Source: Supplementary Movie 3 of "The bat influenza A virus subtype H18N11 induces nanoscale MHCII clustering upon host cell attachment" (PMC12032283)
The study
The authors use single-molecule microscopy on fixed and live cells to examine how MHCII is arranged and moves at the cell surface where virus particles attach.

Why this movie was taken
Virus particles were membrane-labelled (DiD) and fixed to epoxy-coated glass, and live MDCK-II cells were seeded on top ("inverse attachment"). These cells stably express MHCIImEosmut, human HLA-DR with 11 substituted amino acids in the α2 domain, fused to photoconvertible mEos3.2; it is the comparison for wild-type MHCII (Movies 1 and 2). This is example 1 of the mutant. Magenta marks the labelled virus position; the white/grey signal should be the rendered MHCII localisations (colour not stated). Single panel, imaged by sptPALM at 37 °C with 30 ms exposures. The description gives 6 s time bins; the printed clock runs from 0 to 127 sec over 18 frames, about 7.5 s per frame. Scale bar 1 µm.

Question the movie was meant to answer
How is mutant MHCII distributed over time at and away from the virus position, and does this change?

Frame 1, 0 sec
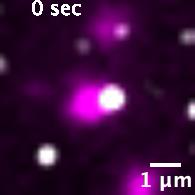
The ventral membrane of a live MDCK-II cell is resting on immobilised H18N11 particles, bringing its mutant HLA-DR within reach of the viral H18. MHCII is an α/β heterodimer anchored in the plasma membrane, where it normally diffuses laterally while presenting peptide. H18 binds MHCII rather than sialic acid, and in influenza viruses generally many weak contacts add up to firm attachment, so a particle could slow or gather receptors that wander beneath it. Modelling and mutagenesis place most of the H18 contact on the α2 domain (PMC10325068), so the 11 substitutions there presumably disturb it. The experiment asks whether this receptor still gathers at the virus or arrives and leaves as it does elsewhere.

In this first time bin, mutant MHCII sits in a few separate spots, with most of the membrane empty. The strongest straddles the rim of the central DiD signal, about 0.7 µm from its centre, and a weaker one lies about 0.4 µm from the dimmer virus above. The central DiD signal is itself about 1.4 µm wide, much more than a typical 0.1 µm influenza particle, so it may be blurred or a clump, and rim signal need not mean H18 contact. A strong spot also occurs far from any bright virus, and the virus near the lower edge has none, so preference for virus is not established. Because only a sparse photoconverted subset is detected, a spot may be one slow molecule localised repeatedly or a small cluster; its persistence will help, though not fully, to distinguish these.

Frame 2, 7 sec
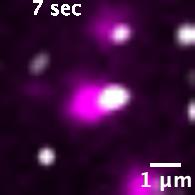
Mutant MHCII is held in the same few places from one time bin to the next, so part of this receptor pool is confined rather than roaming freely. A membrane protein diffusing at a typical 0.1 µm²/s would wander more than 1 µm in 7 s, yet the main spots stay within about 0.2 µm. Because mEos3.2 usually bleaches within seconds or less, they are more likely small clusters, or sites that retain successive molecules, than single receptors.

Confinement does not require virus: the spot far from any bright particle also persists, and one at the field edge strengthens about as clearly as the one beside the upper virus. Cortical actin corrals, endocytic pits or MHCII vesicles near the membrane could hold them. The patch beside the central virus lengthens slightly away from it, so there is no sign of receptors being drawn in. Meanwhile faint spots vanish and others appear elsewhere, probably mobile or briefly detected receptors.

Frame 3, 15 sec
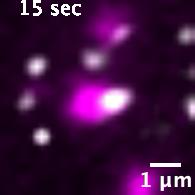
Mutant MHCII now looks like two populations: receptors retained at a few sites, and others whose positions change between time bins. The cluster beside the central virus remains the strongest and shifts only about 0.1 µm, still straddling the rim of the DiD signal, so retention continues there without a visible move toward the virus centre. The spot beside the upper virus weakens, but so does one at the field edge away from bright virus. Bleaching, fewer photoconversions or receptor departure could explain both, and none requires virus release.

Elsewhere, new spots appear, including one in the membrane between the two viruses, more than 1 µm from either centre. The isolated spot in the virus-free region is replaced by one about 0.65 µm away. A single slow receptor or small mobile cluster could have moved that far, at roughly 0.01–0.02 µm²/s, but loss of one molecule and photoconversion of another fits equally well. So far, the turnover shows no bias toward virus.

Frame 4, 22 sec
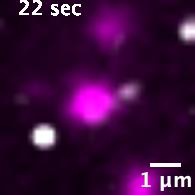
Mutant MHCII does not stay concentrated at the rim of the central virus. The cluster that persisted there through the first three time bins has faded to a weak spot about 0.5 µm farther out, roughly 1.2 µm from the virus centre. From it a faint chain runs back along the flank, and a dim patch now lies over the particle itself, about 0.45 µm from the DiD centre. Receptors may have loosened and wandered both outward and beneath the particle, or the bright molecules may have bleached and others been detected nearby. Either way, the tight retention was temporary in the detected pool and gives no evidence of lasting capture by H18, although contact with the particle has not ended.

Away from the DiD-labelled particles, the spot nearly 1.9 µm from the central virus stays within 0.1 µm and becomes the strongest, while one at the field edge also brightens. General bleaching therefore cannot explain the whole pattern. These sites probably hold slow receptors or small clusters independently of virus, although repeated detection of one molecule remains possible. The spot beside the upper virus nearly disappears, as do several elsewhere.

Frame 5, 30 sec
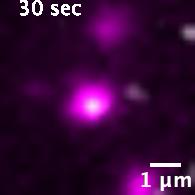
Mutant MHCII now concentrates over the central virus: a compact spot lies within about 0.15 µm of the DiD centre, where the previous time bin held only a dim patch about 0.45 µm out. A receptor probably diffused farther under the particle and slowed, or one already there was photoconverted. A weak residual H18 contact could hold it, but so could chance confinement, and one time bin cannot show capture.

The strong virus-free site, nearly 1.9 µm away, goes dark in the same interval. Its receptor could have crossed to the virus, at roughly 0.1 µm²/s, but no path is visible, and bleaching or internalisation there with separate detection here fits equally well. Such abrupt, complete loss weakens my earlier preference for a cluster at that site; one or a few molecules would do.

The weak spot beside the virus dims and shifts outward to about 1.5 µm, so not all nearby receptors are converging. The field-edge site also dims.

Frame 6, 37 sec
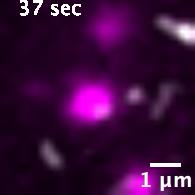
Mutant MHCII is not held at one point on the central virus. The spot near the DiD centre is replaced by a weaker one about 0.45 µm out, still within the virus signal. One slow receptor could have crept the 0.3 µm between them, but bleaching and detection of another receptor fits as well. Receptors can therefore linger near the particle, but they do not accumulate there.

Well away from the bright viruses, two new streaks about 1 µm long appear, and the field-edge site brightens strongly and gains a similar tail. Successive localisations of receptors moving within one time bin would draw such shapes. Their narrowness suggests diffusion along actin-bounded lanes or transport in a vesicle or tubule, although a short random walk can also look elongated. The spot 1.4 µm from the central virus instead stays within about 0.1 µm and becomes more compact, so mobile and confined receptors coexist in virus-free membrane. Fresh photoconversion may contribute to the increase.

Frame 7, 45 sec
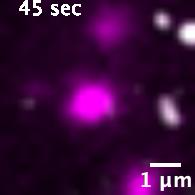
Mutant MHCII is now held most strongly in membrane away from the bright viruses, while its signal at the central particle is slipping off. The weak spot there has faded and lies about 0.65 µm from the virus centre, 0.3 µm from its last position. A receptor could have crept outward over two time bins, or successive molecules may have been detected. Either reading fits brief, weak contact or simple passage better than stable capture by H18.

At the field edge, the tail has resolved into a round, bright site and a separate spot about 1 µm away, where the tail ended. A receptor may have moved between two confinement zones earlier and then paused, but independent molecules are possible. The nearby streak becomes shorter, brighter and differently oriented, which weakens my suggestion of a fixed actin lane or tubule; a slow random walk in a small domain would suffice. The other streak disappears, and the compact spot 1.4 µm from the virus nearly does, so its confinement was transient too.

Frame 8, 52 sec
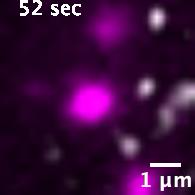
Mutant MHCII leaves no detectable signal on the central virus, whose weak edge spot has disappeared, so its brief stay there has ended or its fluorophore has bleached. A new spot lies about 1.9 µm from the virus centre, with a faint tail pointing back toward the particle. A receptor leaving the edge could diffuse that far at roughly 0.06 µm²/s, but the tail stops short of the virus and carries no direction, so separate detection is equally possible.

In virus-free membrane, the field-edge site loses nearly all its signal while its neighbour brightens and stays within about 0.2 µm. Even the strongest virus-independent retention is therefore temporary in the detected pool. The short streak gives way to a curved track about 2 µm long that carries roughly half as much signal again, probably one or more receptors exploring membrane within the bin. The faint trace between it and the virus is replaced by a bright spot about 0.3 µm farther out, suggesting renewed local confinement or fresh photoconversion, not gathering at H18.

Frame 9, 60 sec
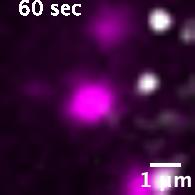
Mutant MHCII is again concentrating at two virus-free sites rather than at the central particle. The spots nearly 2 µm from the central virus and 1.7 µm from the upper one both brighten strongly while shifting only 0.1–0.2 µm. Local confinement with added or repeatedly detected receptors would do this without H18. The field-edge site recovers where it had nearly gone dark, supporting a place that successive receptors revisit, though renewed photoconversion of one already there is possible.

The curved track breaks up into faint patches, consistent with mobile receptors dispersing or bleaching. The central virus regains only a faint trace, centred about 0.7 µm out and reaching from beneath the particle to just beyond its rim.

A bright spot appears about 0.7 µm from the lower-edge virus as the spot 1.5 µm away disappears. One receptor could cover that at roughly 0.08 µm²/s, but separate detection fits too. It lies on the flank, so H18 contact is unproven; persistence would be informative.

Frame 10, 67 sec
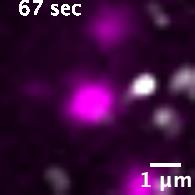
Mutant MHCII keeps turning over without settling firmly on virus. The bright spot beside the lower-edge particle, whose persistence would have hinted at H18 contact, drops to roughly a quarter of its signal after one time bin, shifted about 0.2 µm. Most of that signal left or bleached, and the weak remainder on the flank is too little to show capture.

The strongest retention is still in virus-free membrane. The site 1.8–1.9 µm from the central virus stays bright and shifts only about 0.2 µm, now with a faint tail toward the particle. The tail ends more than 1 µm from the virus centre and has no readable direction, so a receptor may have entered or left this confinement zone.

Its equally bright counterpart near the upper virus collapses to a faint streak, so confinement ends independently at each site. The field-edge site also goes dark, while a broader patch appears about 1.5 µm away; diffusion at roughly 0.08 µm²/s or separate detection would fit. Faint patches give way to a more compact spot, probably brief local slowing. The central virus keeps only a faint trace, about 0.6 µm from its centre.

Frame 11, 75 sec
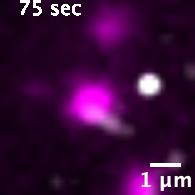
Mutant MHCII reaches the central virus again, but as a mobile receptor rather than a gathered one. A streak runs about 1.8 µm end to end, from over the particle, through the earlier faint trace, into virus-free membrane, with about half its signal over the virus. One or a few receptors diffusing beneath the particle and along its flank within one time bin would draw this. The streak carries no direction, so arrival, departure or separate detections are all possible. Stable H18 binding should instead give a compact spot, although brief contact at the inner end cannot be excluded.

The virus-free site nearly 2 µm away stays bright, becomes rounder and loses its tail, so receptors there remain tightly confined about 0.2 µm farther out. This site has now lasted through four time bins, longer than any single compact spot at the central virus. Most other spots fade or vanish, consistent with dispersal or bleaching, and the lower-edge particle retains no clear flank signal.

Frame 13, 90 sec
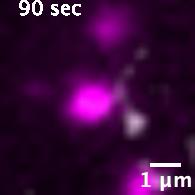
Mutant MHCII loses its longest-lived virus-free site while signal persists at the central virus. The receptor or small cluster held about 2 µm from the virus stayed bright and nearly fixed for one more time bin, its fifth, then dropped to a faint trace within the next. So abrupt a loss fits bleaching, escape or internalisation of one or a few molecules. A patch now appears about 1.3 µm away. Diffusion at roughly 0.06 µm²/s could link them, but no path is visible.

From this patch a faint, beaded track bends along the flank of the central virus, passing about 0.9 µm from its centre, and continues beyond it for roughly 2.5 µm in all. One receptor moving at about 0.2 µm²/s, or several detected in turn, would draw this. Its brightest, slowest part lies about 1.5 µm from the virus centre. The earlier streak under the particle contracted first to a weak patch about 0.3 µm from the DiD centre, with a second at the rim, and a faint arm of the new track now crosses over the particle. Receptors are therefore still exploring the membrane at H18, dimly and without a fixed spot, which suggests exchange more than firm capture.

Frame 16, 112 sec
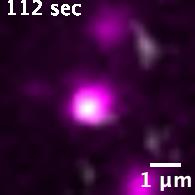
Mutant MHCII now lingers at the central virus, its strongest signal over the particle itself so far. The patch about 1.5 µm away first stays nearly fixed while a track links it to an equally bright inner end over the particle, about 0.5 µm from the DiD centre. The outer patch and track then vanish, leaving a bright, compact spot about 0.4 µm from the centre, which shifts to about 0.2 µm and brightens. A receptor probably diffused in and slowed, though the track carries no direction and separate molecules could draw it.

Receptor signal has now been present at this particle in every bin since the 75 s streak, so residual H18 contact could be retaining the mutant. The 0.4 µm shift between the last two bins, however, suggests creeping within a small zone rather than fixed binding, and a virus-free site held one compact spot for five bins against two here. The lower-edge virus shows the limit: a bright spot on its flank lasts two bins, moving slightly inward, then disappears by bleaching, departure or internalisation. Elsewhere, an elongated patch appears 1.3 µm from the upper virus, so slow receptors also occur away from particles.

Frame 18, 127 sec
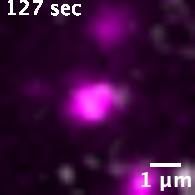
Mutant MHCII loosens from its tight spot at the central virus but does not leave. The compact signal loses roughly 40% of its total within one time bin and spreads along the particle's lower flank. By the next bin it has redistributed, with little further loss, into an arc running from near the DiD centre to the rim about 0.9 µm out. One receptor may have been released and begun wandering beneath the particle, or it bleached and others were detected nearby. Signal has now been present here for eight bins, since 75 s, so weak residual H18 contact or local confinement is plausible, but its constant change of shape argues against firm capture.

In virus-free membrane, an elongated patch about 2.4 µm away rounds up within 0.1 µm, again showing confinement without virus. Near the upper virus, the bright patch gives way to faint arcs, probably mobile receptors. Over the lower-edge virus, signal returns and then falls by about half.

Overall, this mutant exchanges at H18N11 without staying fixed, yet from 75 s the central particle carried more signal than any equal area of virus-free membrane examined. One particle cannot show that H18 caused this; whether wild-type differs needs its own movies.

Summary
Mutant HLA-DR diffuses in the ventral membrane of a live MDCK-II cell above immobilised H18N11 particles. Receptors alternate between wandering and brief confinement, and each time bin samples only a few photoconverted molecules. From 0 to 15 s the strongest site straddled the rim of the central virus, about 0.7 µm from its centre. It broke up at 22 s, leaving a dim patch over the particle, became compact there at 30 s, lay farther out at 37–45 s, and was absent at 52 s. Meanwhile a virus-free site nearly 2 µm away held signal from 52 to 82 s. From 75 s onward every bin held signal at the virus: a streak reaching into open membrane, weak patches at 82 s, a faint arm of a passing track at 90 s and a track ending over the particle at 97 s. It was strongest and compact at 105–112 s, then spread at 120–127 s. Receptors probably exchange between the virus and surrounding membrane, although bleaching and fresh photoconversion can mimic departure and arrival.

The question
The movie answers partly. Mutant MHCII is sparse and changes place throughout, both at and away from virus. Near the central particle (within 0.7 µm of its centre), signal was below the virus-free average at 52–67 s, but from 75 to 127 s it averaged about nine times that average and exceeded every equal virus-free area examined. So the distribution does change, with a late, mobile enrichment at this one particle rather than a fixed cluster; single virus-free sites (22 and 75 s) were still as bright for shorter times. In the companion movies, one wild-type example holds a strong cluster at the virus until about 45 s and then loses it, another shows signal there throughout, and the second mutant example has almost none until a compact rim spot at 105–120 s. Two examples of each, with clipped display brightness, cannot show how much the substitutions reduce binding.

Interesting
1. The receptor pauses in virus-free membrane, notably for five bins from 52 to 82 s. Single-molecule tracking in CHO cells found most MHCII highly mobile (PMC3989578), so such pauses need an explanation; actin corrals, endocytic pits or membrane-proximal vesicles could hold it. I am fairly sure of the confinement, but not its cause. Two-colour imaging with actin or clathrin, plus latrunculin, would test this.

2. A site at the field edge nearly goes dark at 52 s and recovers at 60 s, possibly because successive receptors revisit a lasting membrane domain. Confidence is low, since one receptor could blink or another be photoconverted. A long-lived dye on MHCII, with single-particle tracking, would separate these.

3. The receptor signal stays at the central virus for eight bins from 75 s, but keeps changing shape and becomes compact for only two. The mutant may keep a weak H18 contact, or the membrane may be locally confining where it meets the particle. Confidence is low from one episode. Dwell times over many particles, compared with wild-type, particles lacking H18 and randomly chosen virus-free positions, would distinguish them.

